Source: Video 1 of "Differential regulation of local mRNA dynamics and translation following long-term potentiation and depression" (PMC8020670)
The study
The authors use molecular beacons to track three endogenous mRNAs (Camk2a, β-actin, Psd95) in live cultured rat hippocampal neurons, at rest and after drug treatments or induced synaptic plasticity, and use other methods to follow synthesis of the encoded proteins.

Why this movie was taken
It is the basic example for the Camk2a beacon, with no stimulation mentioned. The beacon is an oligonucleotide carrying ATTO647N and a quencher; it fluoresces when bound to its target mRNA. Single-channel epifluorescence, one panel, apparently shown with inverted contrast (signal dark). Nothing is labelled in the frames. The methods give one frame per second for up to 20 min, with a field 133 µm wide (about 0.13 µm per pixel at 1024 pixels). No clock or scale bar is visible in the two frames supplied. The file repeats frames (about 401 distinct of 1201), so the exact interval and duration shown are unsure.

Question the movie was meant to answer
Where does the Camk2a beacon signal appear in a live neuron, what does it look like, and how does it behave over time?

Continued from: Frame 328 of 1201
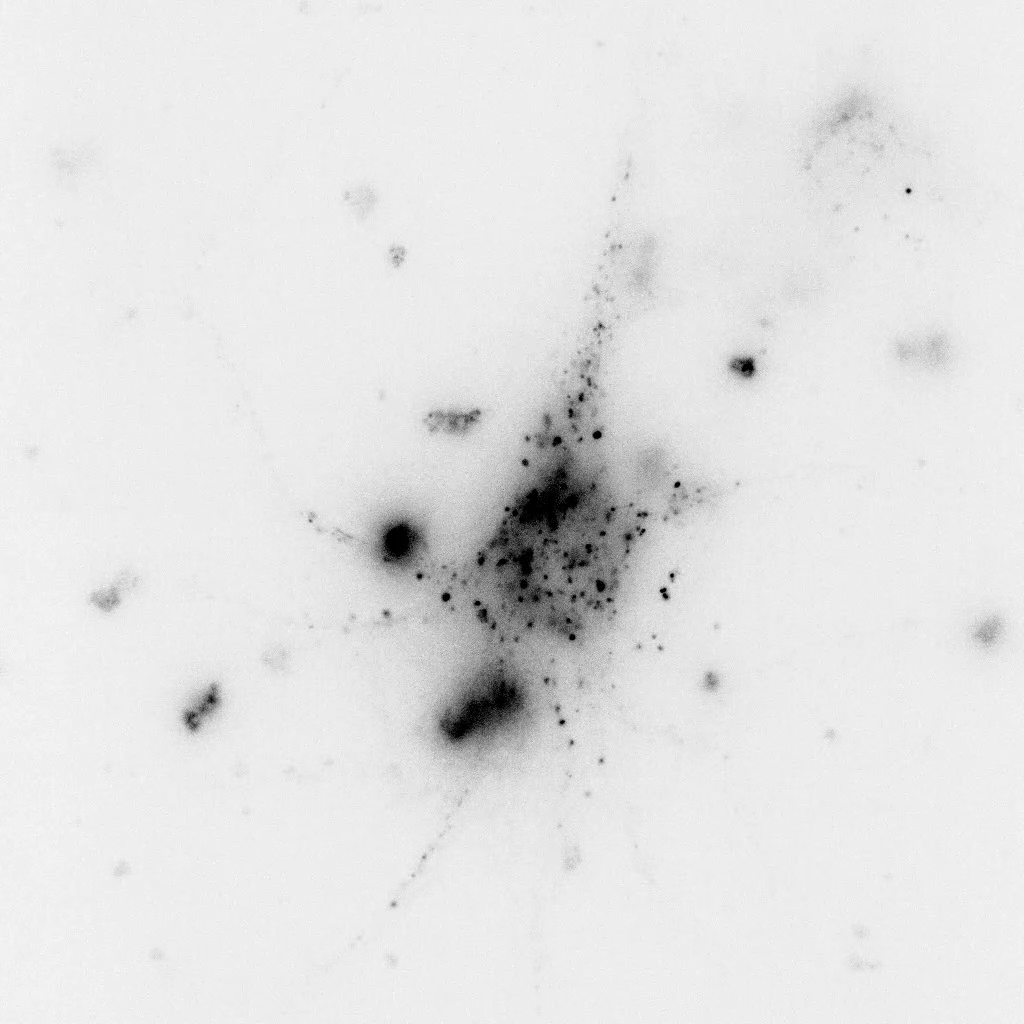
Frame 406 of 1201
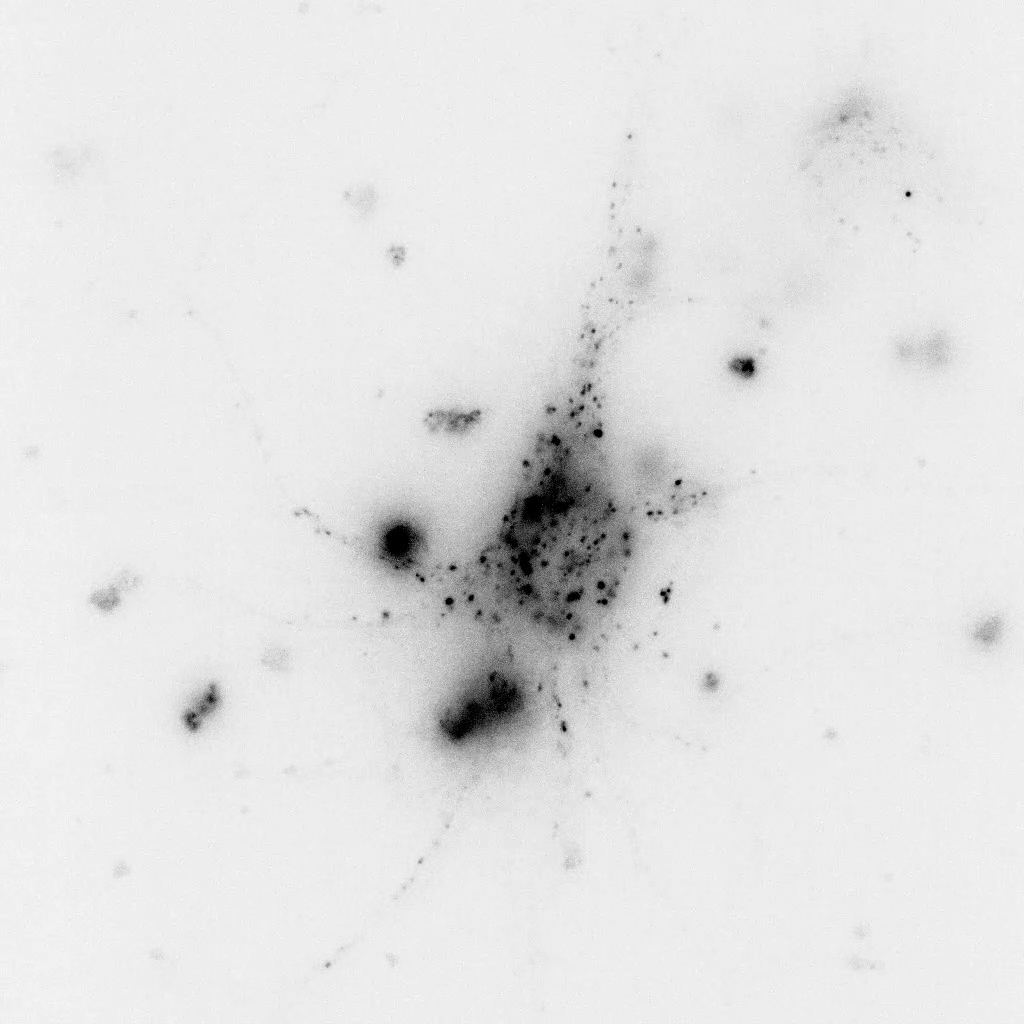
Two Camk2a granules make long runs of similar length in opposite directions. In the long process below the soma, the leading spot waits through about half the interval, then travels about 11–12 µm away from the cell body, caught at intermediate positions before it slows near the end. A long pause followed by directed movement along the process suits a docked granule engaging kinesin, or outward-moving motors if microtubule polarity is mixed, as known in dendrites. Diffusion would be less likely to carry it so far in line. Its earlier reversals therefore did not prevent a net outward delivery.

Beneath the soma, the granule that had just come in from the periphery first slips slightly outward, then early in the interval runs another 13 µm or so to the soma edge, probably on dynein. It has now been withdrawn over some 25 µm in two runs with a pause between. A prominent spot in the neighbouring process lingers meanwhile.

Other processes stay on their own schedules. The spots in the row beside the soma draw together late, by just over 1 µm, probably sharing a docking site. A spot also reappears farther along the main dendrite, though its identity is uncertain. The large parked spots remain fixed.

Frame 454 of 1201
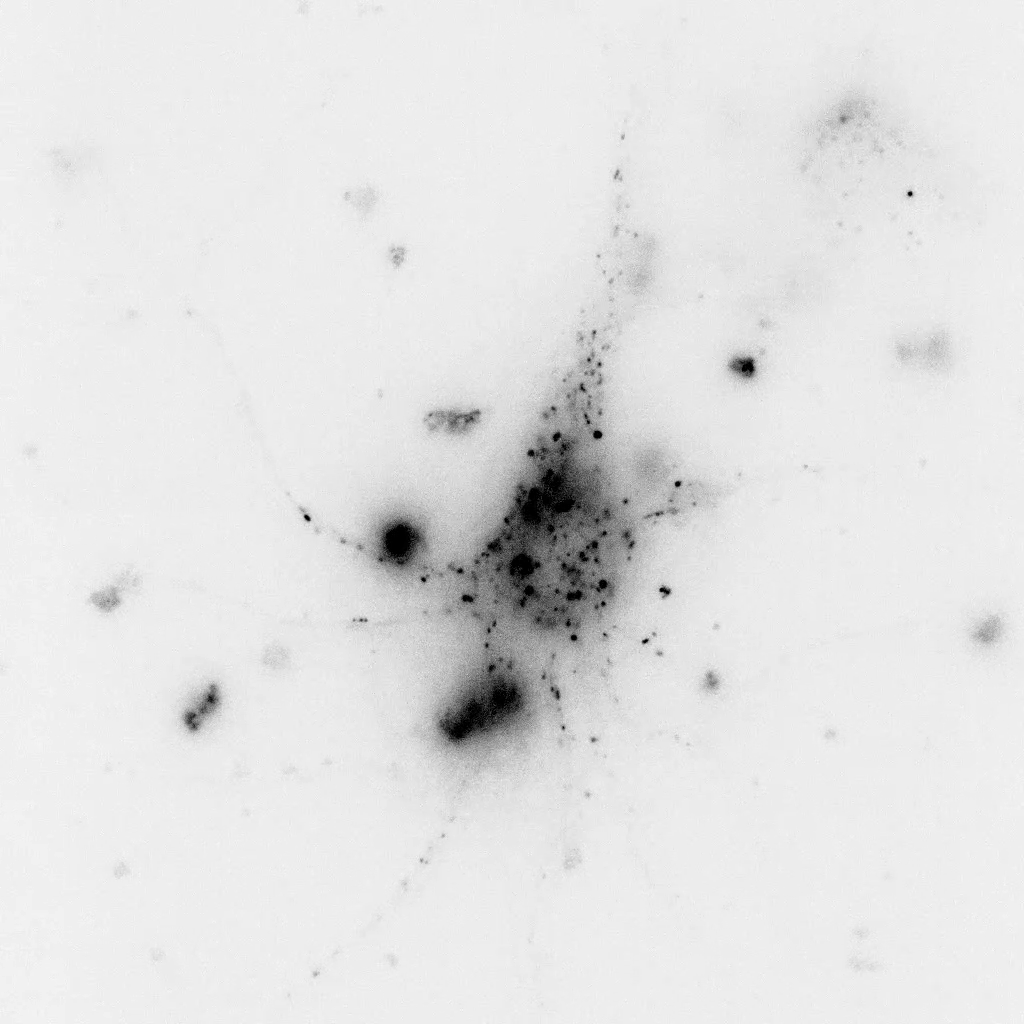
The neuron launches a Camk2a granule on its longest run so far. In the thin process passing the round mass, a large spot leaves the soma side late in the interval, passes along the mass and covers about 20 µm outward in one continuous sweep, picking up speed past the mass before halting where only faint puncta lay. This ordered displacement fits kinesin engaging fully after hesitant motion, far better than diffusion. In the neighbouring process below the mass, a solitary spot that had long been parked also starts outward, by about 3–4 µm so far.

The row beside the soma splits instead: one granule leaves the shared site, steps about 3 µm, pauses, then goes another 3–4 µm while its partners stay. The presumed docking site therefore released one granule without emptying. Beneath the soma, the prominent spot creeps 4–5 µm inward, slowing as it goes, probably by dynein, while in the next process a granule runs about 12 µm outward and then falls back by 4–5 µm. In the long process, the leading spot adds only about 2 µm outward, so its earlier run has mostly ended. The large spot at the dendrite's base stays parked.

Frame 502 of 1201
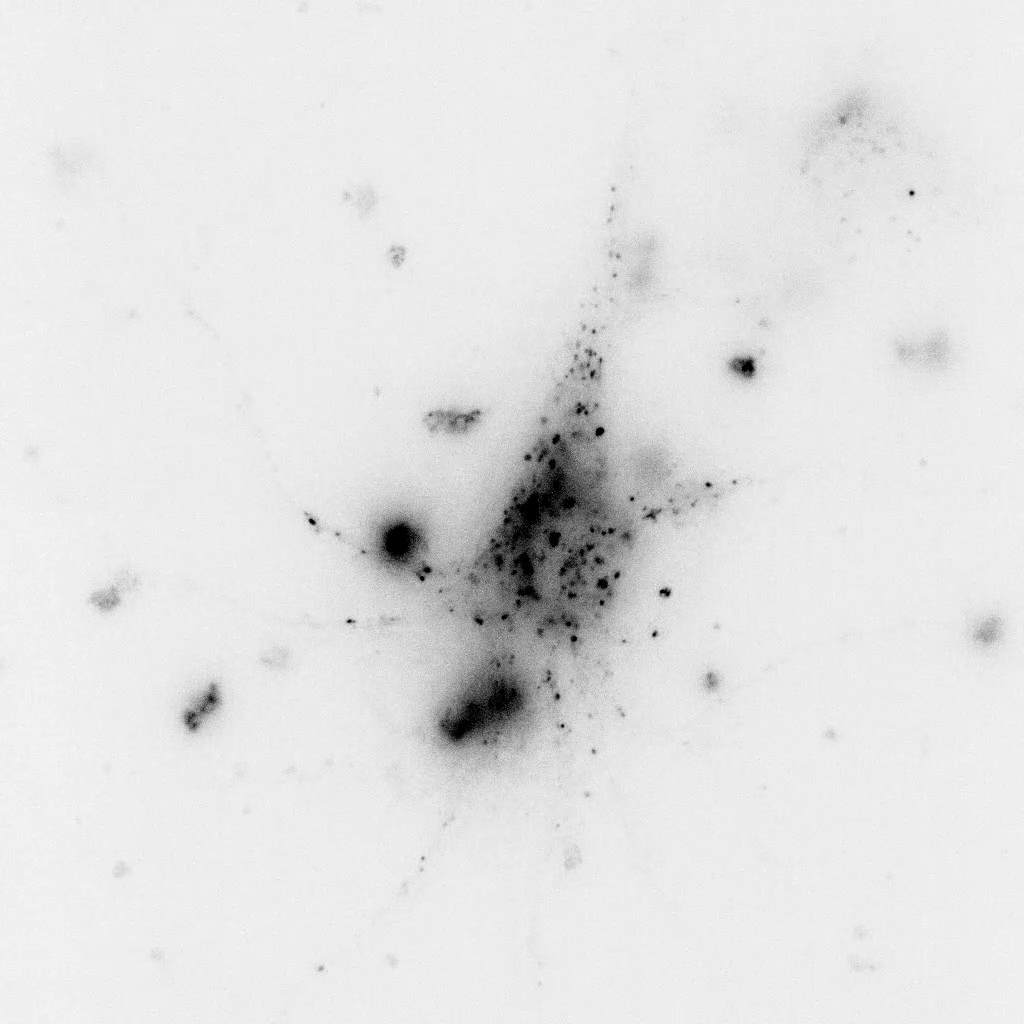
The neuron moves Camk2a granules both ways in the process on the opposite side of the soma from last interval's fast run. A prominent spot there moves about 3–4 µm outward early on and docks. At the same time, a fainter granule far out in the same process runs about 10 µm inward and stops a few micrometres beyond it. The puncta that line the process by the end therefore include at least one arrival from the periphery, so this file is not built by export alone. Kinesin and dynein probably work side by side here, on different cargoes at the same moment.

The earlier fast runner stays parked in the process passing the round mass, within about 1 µm of where it stopped, so its run ended in docking rather than continued export. In the row beside the soma, the two lower spots draw together early and then look like one, probably sharing a site, though one may have left focus.

The far end of the main dendrite loses its visible puncta, by inward transport or defocus. One large somatic cluster loses its round outline, perhaps splitting, while the spot at the dendrite's base remains tethered.

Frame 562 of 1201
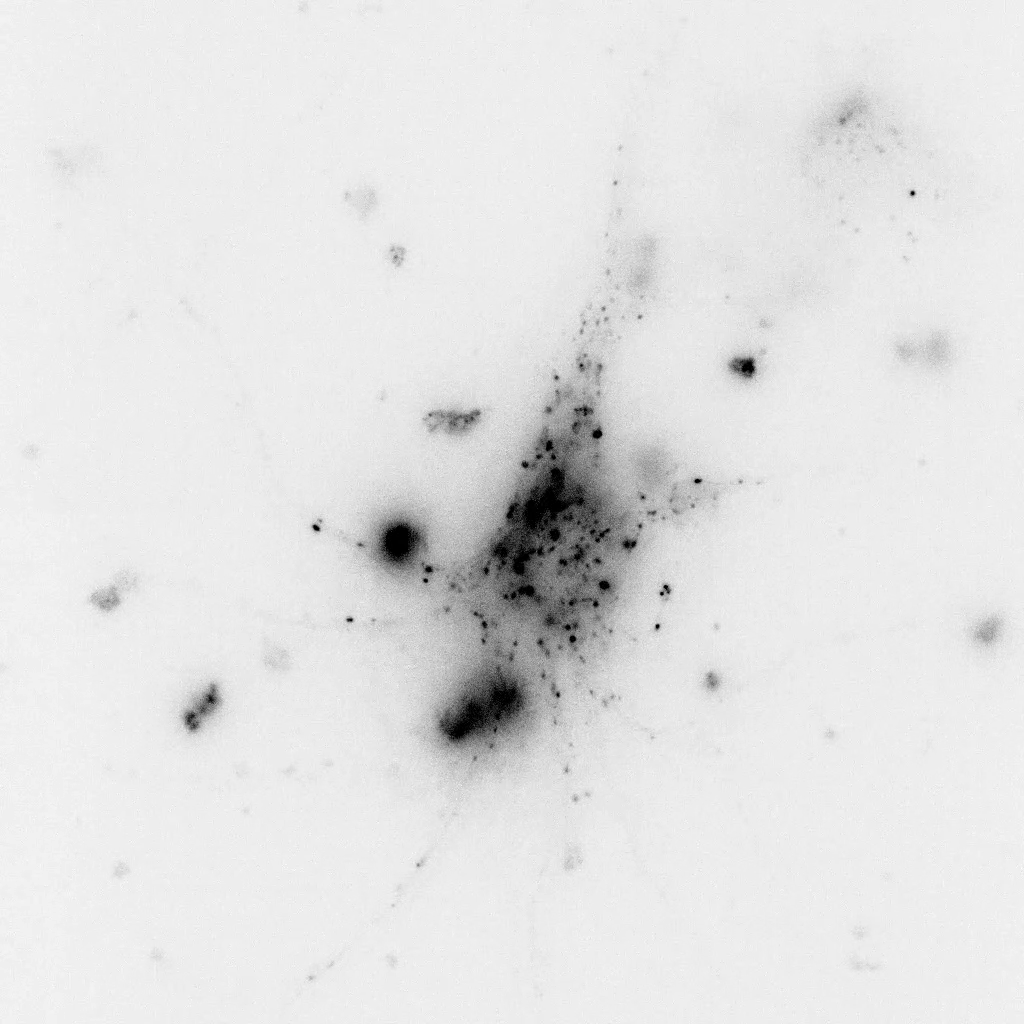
The neuron mostly parks its Camk2a granules this time, but parking does not mean being fixed. The fast runner in the process past the round mass leaves its site early, moves about 4 µm toward the soma, pauses there, and then returns almost all the way before it settles again. The excursion and return suit brief dynein engagement answered by kinesin, or an elastic tether to something that itself moves. In the long process, the leading spot makes a smaller loop of the same kind, about 2 µm inward and back.

In the row beside the soma, the upper docking site resolves early into about three close spots and stays that way. Several granules probably share a site without fusing, though slight motion or focus could also separate them.

In the opposite process, the prominent spot and a fainter one about 5 µm beyond it both stay docked throughout, while puncta nearer the soma thin out. The main dendrite's dense proximal group also loosens, and faint puncta reappear far out, so the distal loss was temporary. The large spots at the dendrite's base and lower soma remain parked.

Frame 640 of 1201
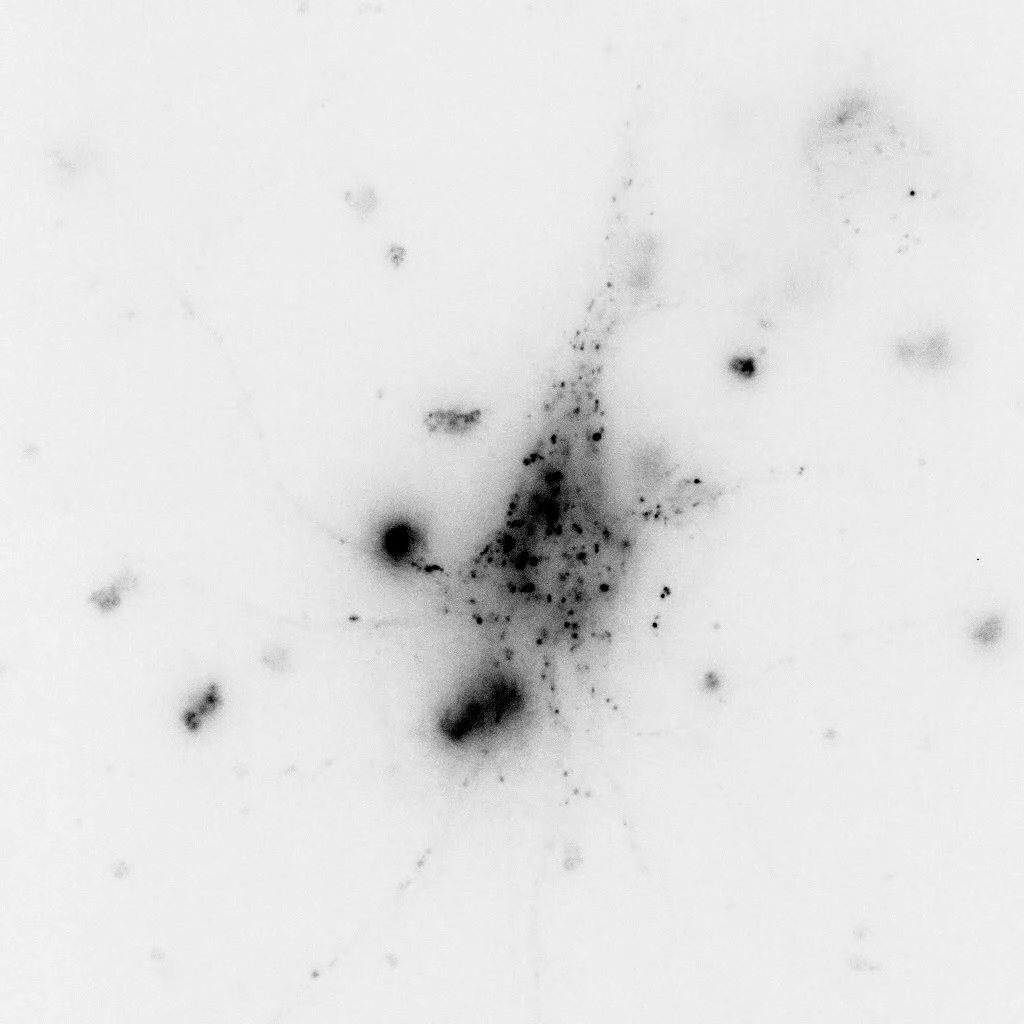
The neuron calls a far-travelled Camk2a granule back toward the soma. In the process past the round mass, the earlier fast runner leaves its site early and moves about 6 µm closer to the cell body, where it lingers for much of the interval. It then moves on toward the mass and is lost against it, while puncta line up more densely between the mass and the soma. Dynein probably took over and drew it in stepwise, so its outward trip ended in withdrawal rather than delivery at that site.

In the opposite process, the prominent spot stays docked while the fainter one just beyond it leaves in mid-interval and runs about 8 µm farther out, with small hesitations, until it meets another punctum and stops. Kinesin probably carried it, and its docked neighbour was not taken along. The main dendrite and soma reshuffle without a clear net flow. The row beside the soma hardly changes, and the large spots at the dendrite's base and lower soma remain parked, so retention is still local.

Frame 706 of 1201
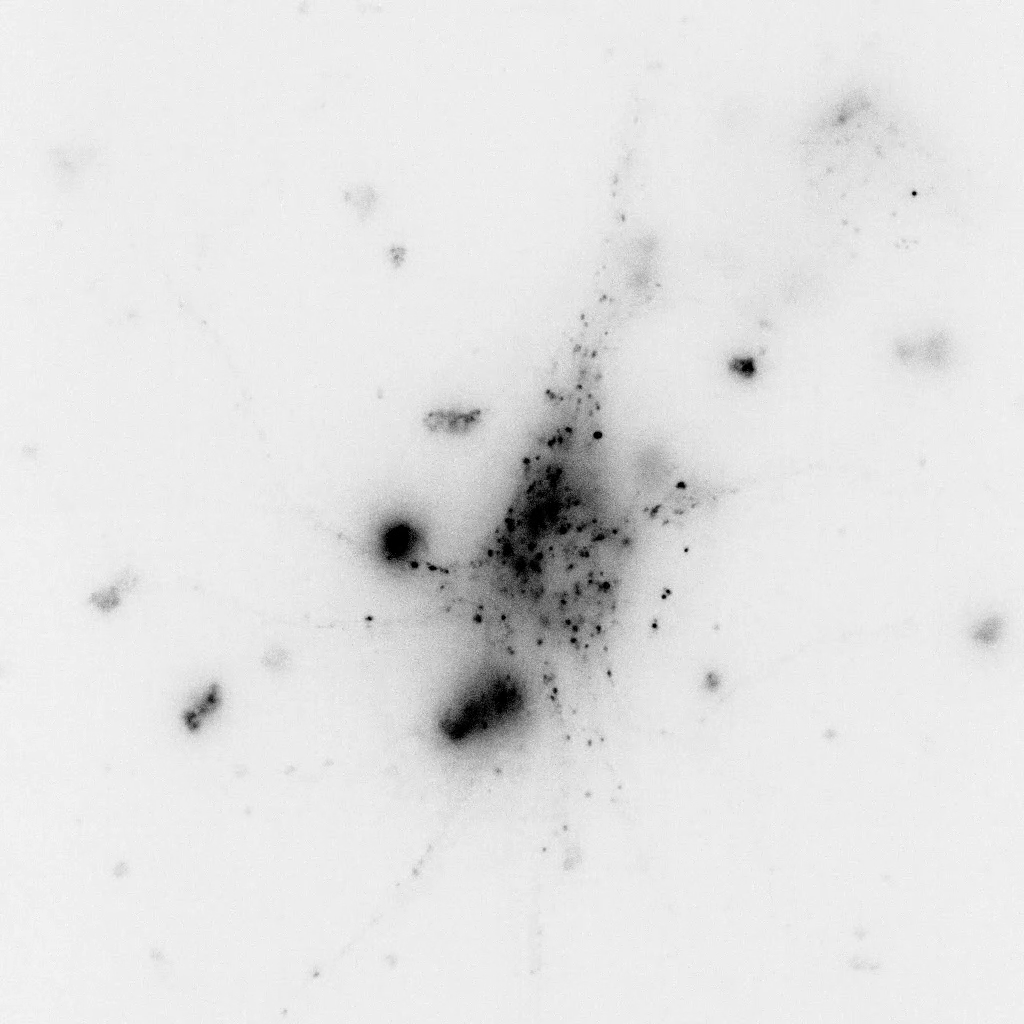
The neuron brings one Camk2a granule home along the process on the opposite side. The granule that had just reached the far punctum leaves it early and runs about 12 µm inward, stopping just short of the prominent spot, which has itself stepped about 2 µm toward the soma. Out and back in quick succession, probably by kinesin and then dynein, looks more like patrolling than delivery; other dendritic mRNAs also run, stop and reverse in this way [PMC6639396].

In the row beside the soma, the upper cluster drops from about three spots to two early on. The missing one is caught as it leaves, travels 5–6 µm along that line and stays there. A quick motor run followed by recapture is likely, with each granule held by its own tether. In a thin process beside the one passing the round mass, a solitary spot waits through most of the interval before a 2–3 µm inward step.

Beneath the soma, puncta now reach several micrometres farther out, by export or coming into focus. The elongated signal by the round mass opens into a file of puncta, so it probably contained several granules. The large spots at the dendrite's base and lower soma remain parked.

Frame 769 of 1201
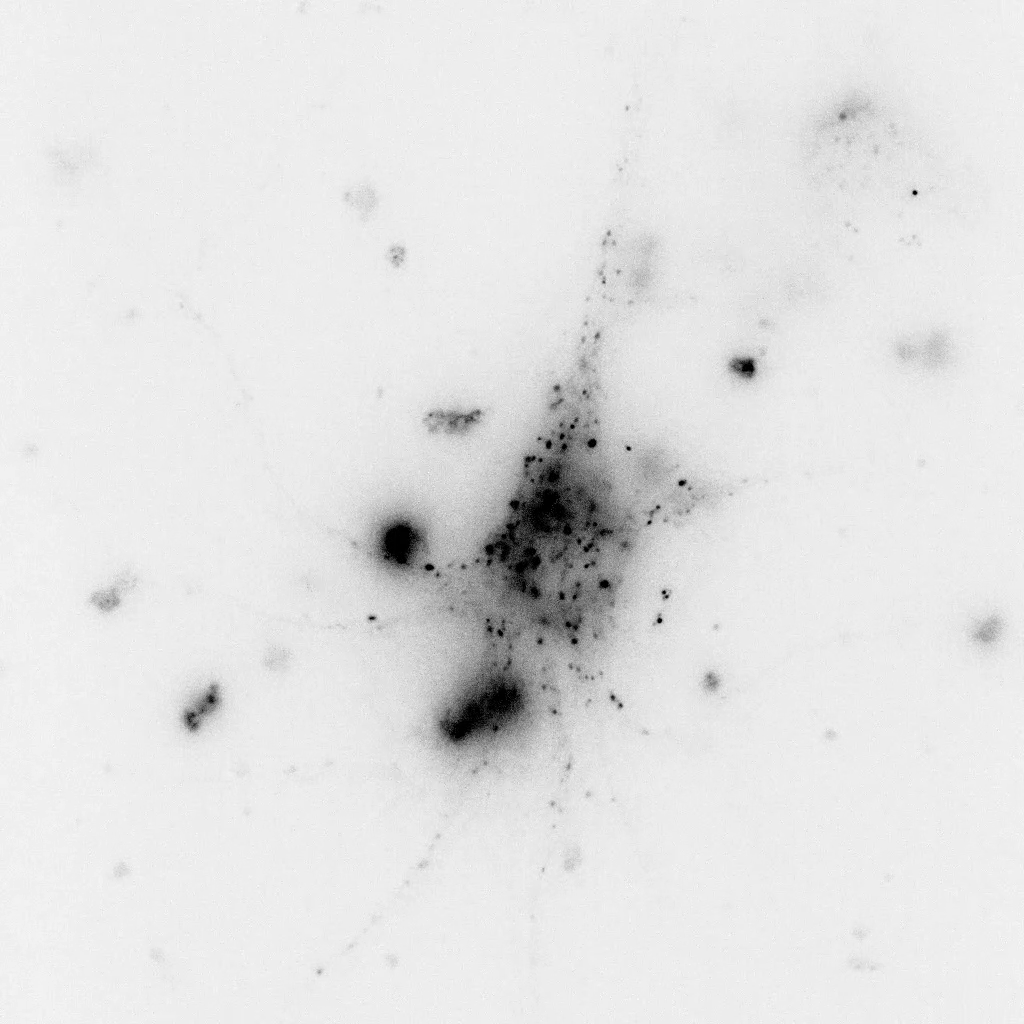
The neuron sends the Camk2a granule at the far end of the row beside the soma on a long run. Parked there for the past interval, it starts off early along the line of the row, is lost for a few images where it crosses the opposite process, and then comes in along a curved neurite to a stop beside the main dendrite's base, about 20 µm in all. It lingers there, then backs off by 2–3 µm. The curved, single-file path fits motor transport in a neurite skirting the soma; only the short gap leaves its identity open. Its former neighbours barely move, so release is still selective.

Beneath the soma, another granule sets off just as early and runs about 17 µm outward to a group of distal puncta. Late in the interval a granule comes back from there and covers 8 µm or so inward, still moving at the end. In the next process, one spot edges 3–4 µm outward and settles beside another, perhaps at a shared tether. The main dendrite regains distal puncta. The large spot at its base finally slips about 1 µm toward the soma, so "fixed" was too strong; a loosely tethered granule or lysosome fits better.

